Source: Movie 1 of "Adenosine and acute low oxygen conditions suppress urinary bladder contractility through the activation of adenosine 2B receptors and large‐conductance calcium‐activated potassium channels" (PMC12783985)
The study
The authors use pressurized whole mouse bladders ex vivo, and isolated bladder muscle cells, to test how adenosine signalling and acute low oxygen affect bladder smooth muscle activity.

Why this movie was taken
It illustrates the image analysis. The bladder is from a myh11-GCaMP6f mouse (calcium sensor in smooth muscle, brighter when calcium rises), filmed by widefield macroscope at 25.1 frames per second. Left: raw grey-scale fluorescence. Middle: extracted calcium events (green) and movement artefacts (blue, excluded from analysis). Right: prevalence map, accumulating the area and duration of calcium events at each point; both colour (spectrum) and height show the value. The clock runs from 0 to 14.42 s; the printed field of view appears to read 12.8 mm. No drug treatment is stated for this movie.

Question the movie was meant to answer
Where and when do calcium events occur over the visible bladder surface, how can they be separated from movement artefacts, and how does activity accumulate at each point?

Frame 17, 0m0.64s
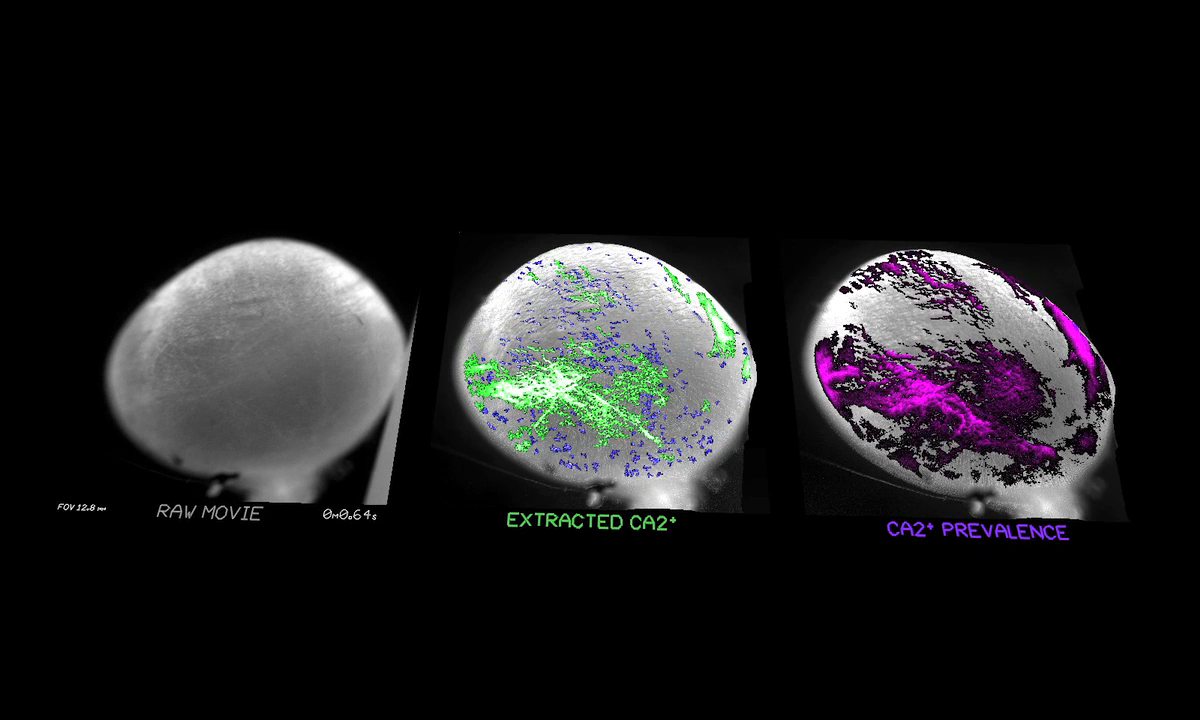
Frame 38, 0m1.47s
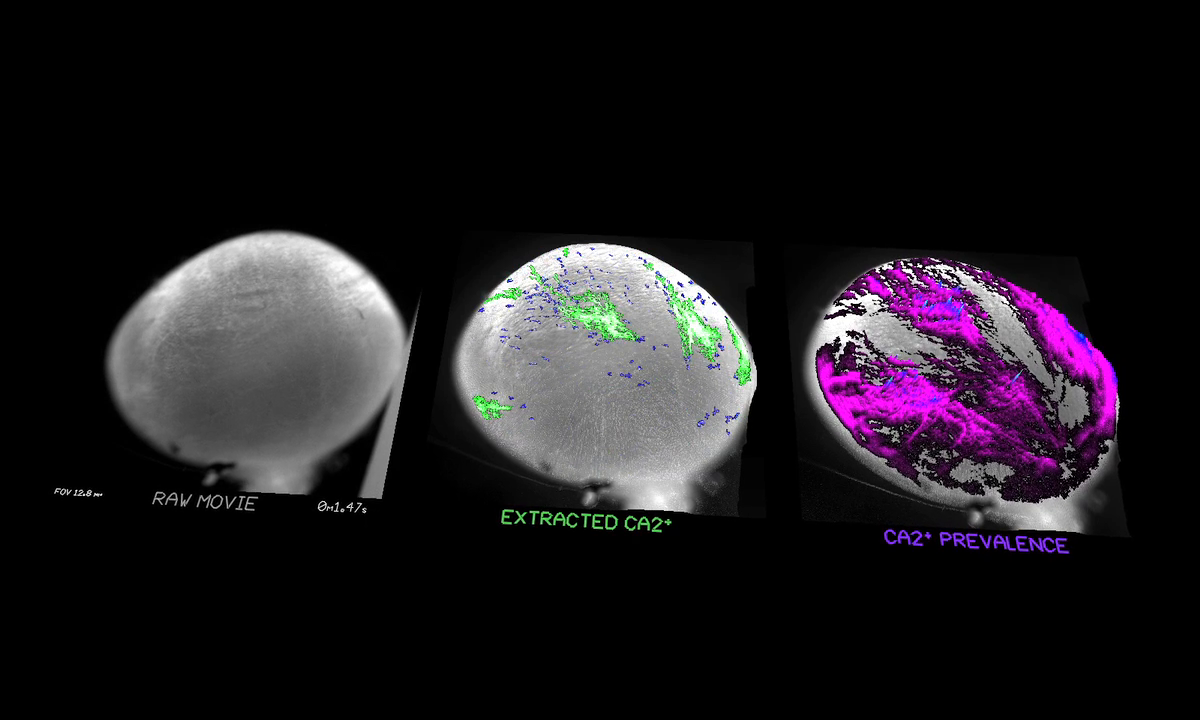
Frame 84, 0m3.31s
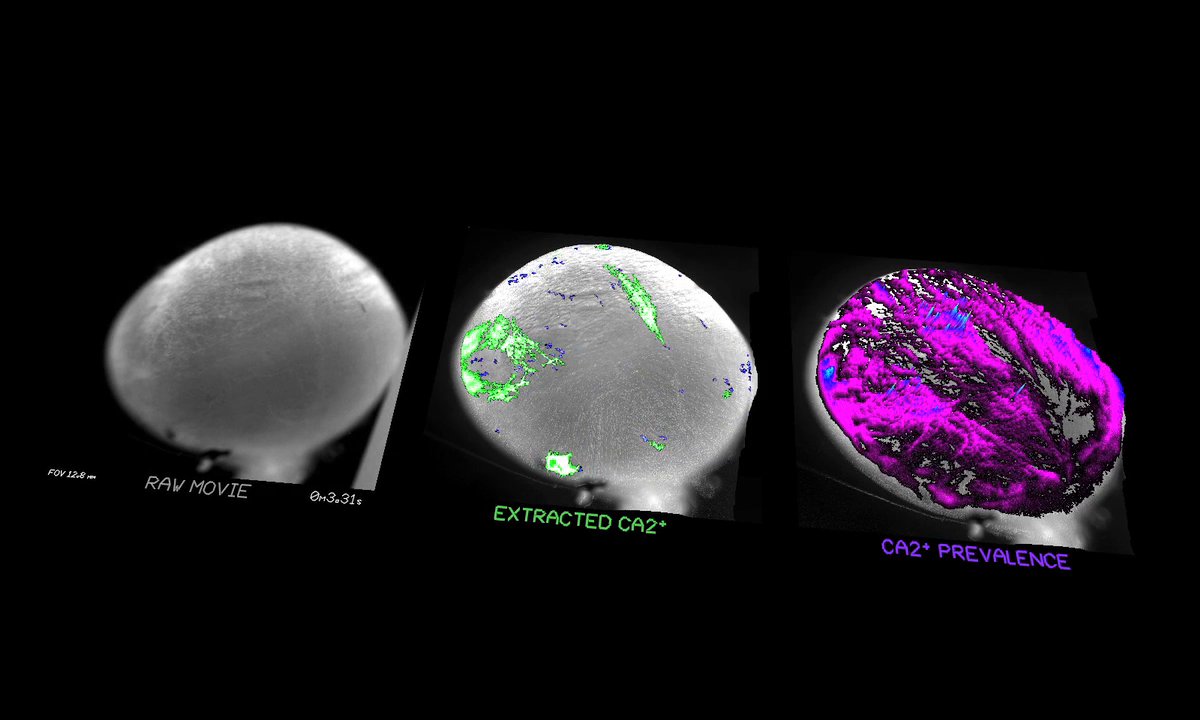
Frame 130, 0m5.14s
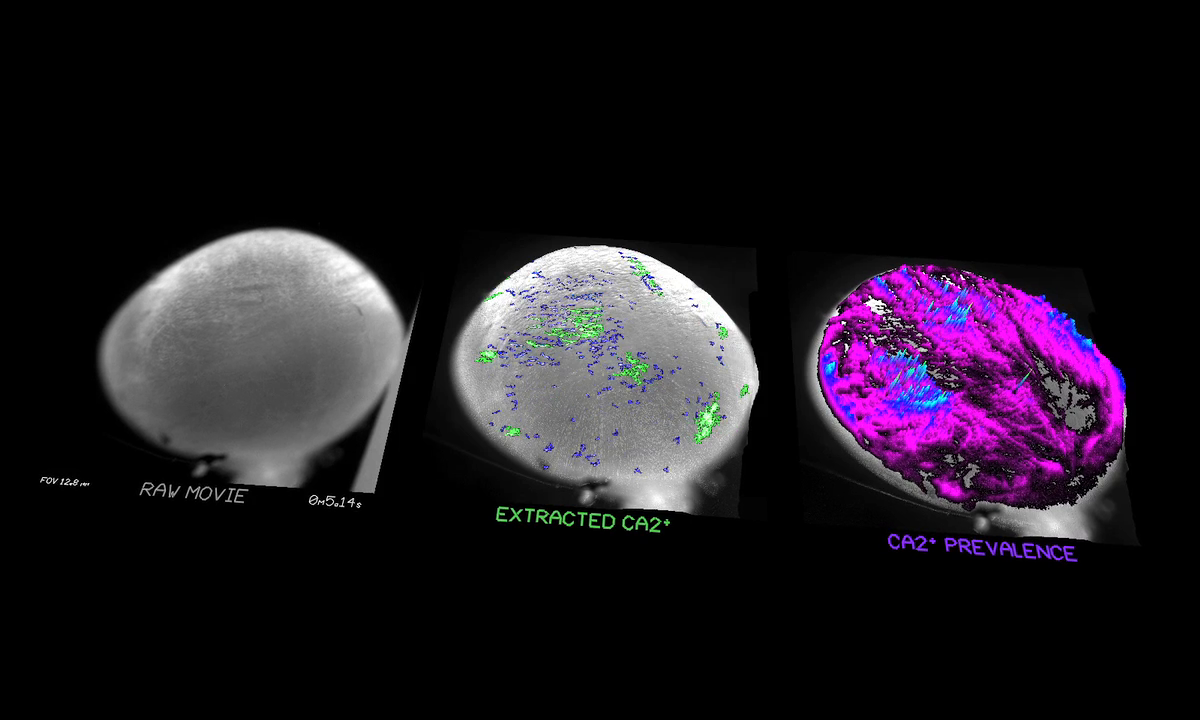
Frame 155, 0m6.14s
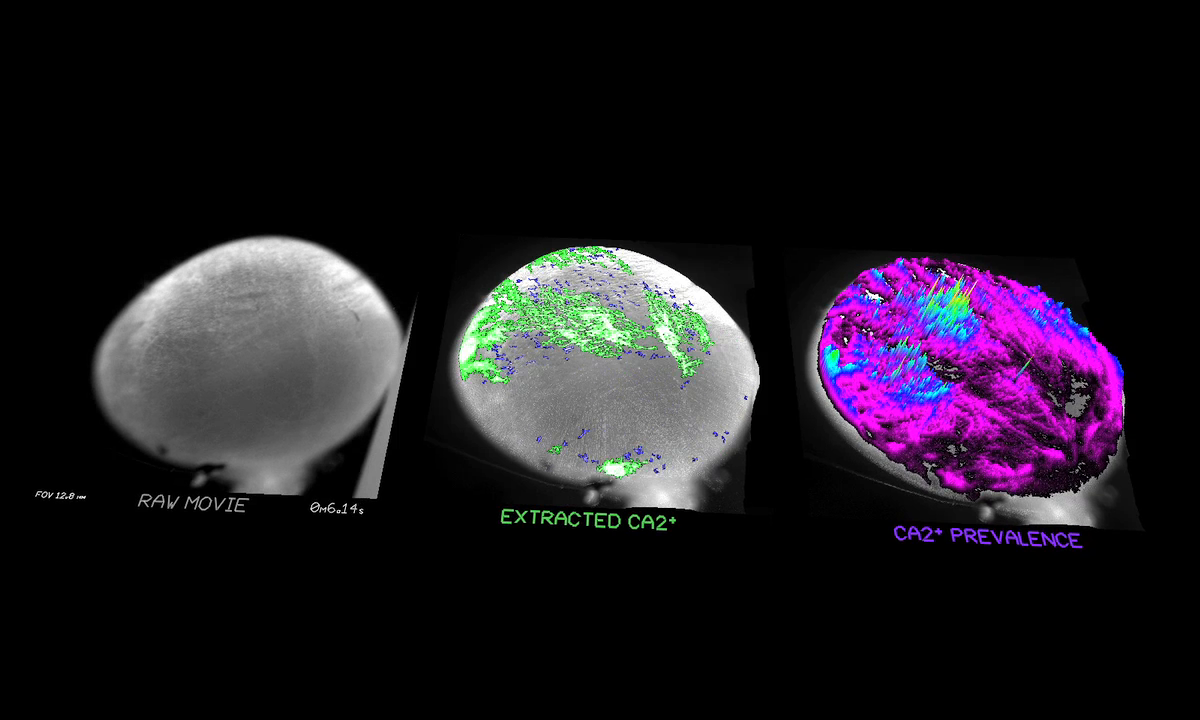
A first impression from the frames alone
The mid-wall region is revisited about every 3.5 s, more regularly than the notes concluded. Seen: a large bright calcium event occupies roughly the same mid-wall region at about 0.6 s (frame 17), 4.1 s (frame 104), 7.4-7.8 s (frames 187-197), 10.8 s (frame 273) and 14.4 s (frame 363). The notes counted only the three compact patches and called the intervals uneven. With the branching event at 0.6 s and the band at 7.4 s included, the gaps are all roughly 3-4 s. Inference: one slow timekeeper may be at work, such as a dominant pacemaker, a circulating wave or a tissue recovery time, even though the approach to the region differs each time. Caution: there are only five visits, picked by eye, and the 7.4 s event is centred lower and nearer the flank.

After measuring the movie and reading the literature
One bladder patch fires every 3.5 seconds
In one 14-second recording of one mouse bladder, a fixed patch of muscle lit up five times at gaps of about 3.5 seconds although activity reached it by different routes, but four gaps cannot show that a clock is at work.

The cause cannot be tested here: this is one bladder, one 14.4 s clip, five visits and four gaps, and the rhythm does not recur convincingly in 0 of 3 independent active panels.

The bladder wall does not fire as one unit; calcium events begin in several places, spread and die. The first reader noticed one mid-wall area being revisited evenly. That much is real. After registering the rotating picture, a small circle fixed on the displayed tissue is active five times, with onset gaps of 3.43, 3.66, 3.43 and 3.50 s. All five visits share a core of tissue. The raw fluorescence panel, which carries no overlay, shows the same visits: a site chosen from one visit follows the patch in the other frames at r = 0.91. Its peaks are slightly less even, CV about 0.05.

How remarkable this is depends on selection. For a site fixed in advance, such evenness arises by chance in about 1%; for the best of 10-20 sites, in 5-27%. Just outside the core, gaps range from 2.8 to 4.2 s or visits are missed, and the median variation among testable blocks is 17%. What is common is a spacing of 3-4 s over much of the active wall.

A single timekeeper is not supported. An upper-left patch repeats every 3.9 s and its lead over mid-wall shrinks from 1.96 to 0.52 s. A wave circling the visible face is unlikely because that face is almost silent from 11.67 to 12.23 s, yet the next visit is punctual; the hidden half is unseen. Two private clocks are possible, but in the later cycles intermediate sites fire in sequence, as conduction would give. I lean to local recovery with re-excitation by neighbours, at 45%; this is inference.

The source paper plots recurrent whole-surface bouts and calls one condition regular. In its review file the authors show six waves from a stable site with gaps of about 6-9 s, call timing between sites haphazard, name refractoriness, and include removed maps of rhythmicity and pixel event rate. Tissue-level rhythmicity in bladder is established. What remains new is small: even spacing at one patch despite changing routes. The authors' 80 s original would decide whether it lasts.

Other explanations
1. Chance evenness plus choice of site, about 22%. FOR: 4 gaps; best-of-10-to-20-sites probability 5-27%; weak recurrence elsewhere. AGAINST: the region was named before measurement, and the raw panel agrees, though that confirms the visits, not the cause.

2. Separate local oscillators, about 18%. FOR: upper-left patch (84,92) fires at 2.01, 5.93, 9.87, 13.78 s (about 3.9 s) against mid-wall about 3.4 s; lag shrinks 1.96, 1.53, 1.07, 0.52 s (derived). AGAINST: a site 8 px away, (92,96), yields only 3 of those 4 events; at about 10-11 s and 14 s intermediate sites fire in sequence between the two patches (9.87, 10.38, 10.55, 10.94 s; 13.78, 14.02, 14.25, 14.30 s), suggesting conduction, so the patches are not independent; four cycles only.

3. One pacemaker for the wall, about 8%. FOR: common 3-4 s spacing. AGAINST: changing lag, changing routes, irregular neighbouring sites. A stable but variably conducting site is not excluded.

4. Circulating wave, about 5%. FOR: sweeping fronts. AGAINST: nearly silent visible face at 11.67-12.23 s followed by an on-time visit. Hidden hemisphere not excluded.

5. Artefact, <2%. AGAINST: raw panel r = 0.91 on held-out frames, no repeated frames.

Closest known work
Nearest: PMC12783985 with its review file (opened). Same: repeated waves from or through a stable area with wave-to-wave variation, pixel event rates, rhythmic whole-surface bouts, refractoriness named. Left as new: only the even gaps of about 3.5 s at one fixed patch in this clip, with differing entry routes.
PMC13134435 (review, opened by keyword): bladder lacks organ-wide regular contraction but is rhythmic at cell and tissue level, no accepted pacemaker; the passages read contain no interval measurement at a fixed site in intact mouse wall.
PMC6335571 (opened by keyword): rat whole-bladder micromotions, pressure and movement, gap-junction block; not calcium at a fixed site.
PMC9614935 (listing only, not opened): pacemaker-driven calcium waves in mouse renal pelvis.
Only three searches were run.

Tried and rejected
One shared clock as lead idea: drifting lag and irregular neighbours. Visible circulating wave: near-silence then an on-time visit. Different tissue at each visit: 2,989 px shared. s002.mov baseline as replicate: same recording. Autocorrelation lags: unreliable in 14 s, many maxima at about two periods. Brightness of the extracted panel as independent evidence: withdrawn, since the overlay may brighten events; replaced by the raw panel. Single-site chance values: replaced by best-of-many-sites values; pooled intervals are spatially correlated, so these are approximate. First prevalence decoding returned nothing and was rerun more coarsely.

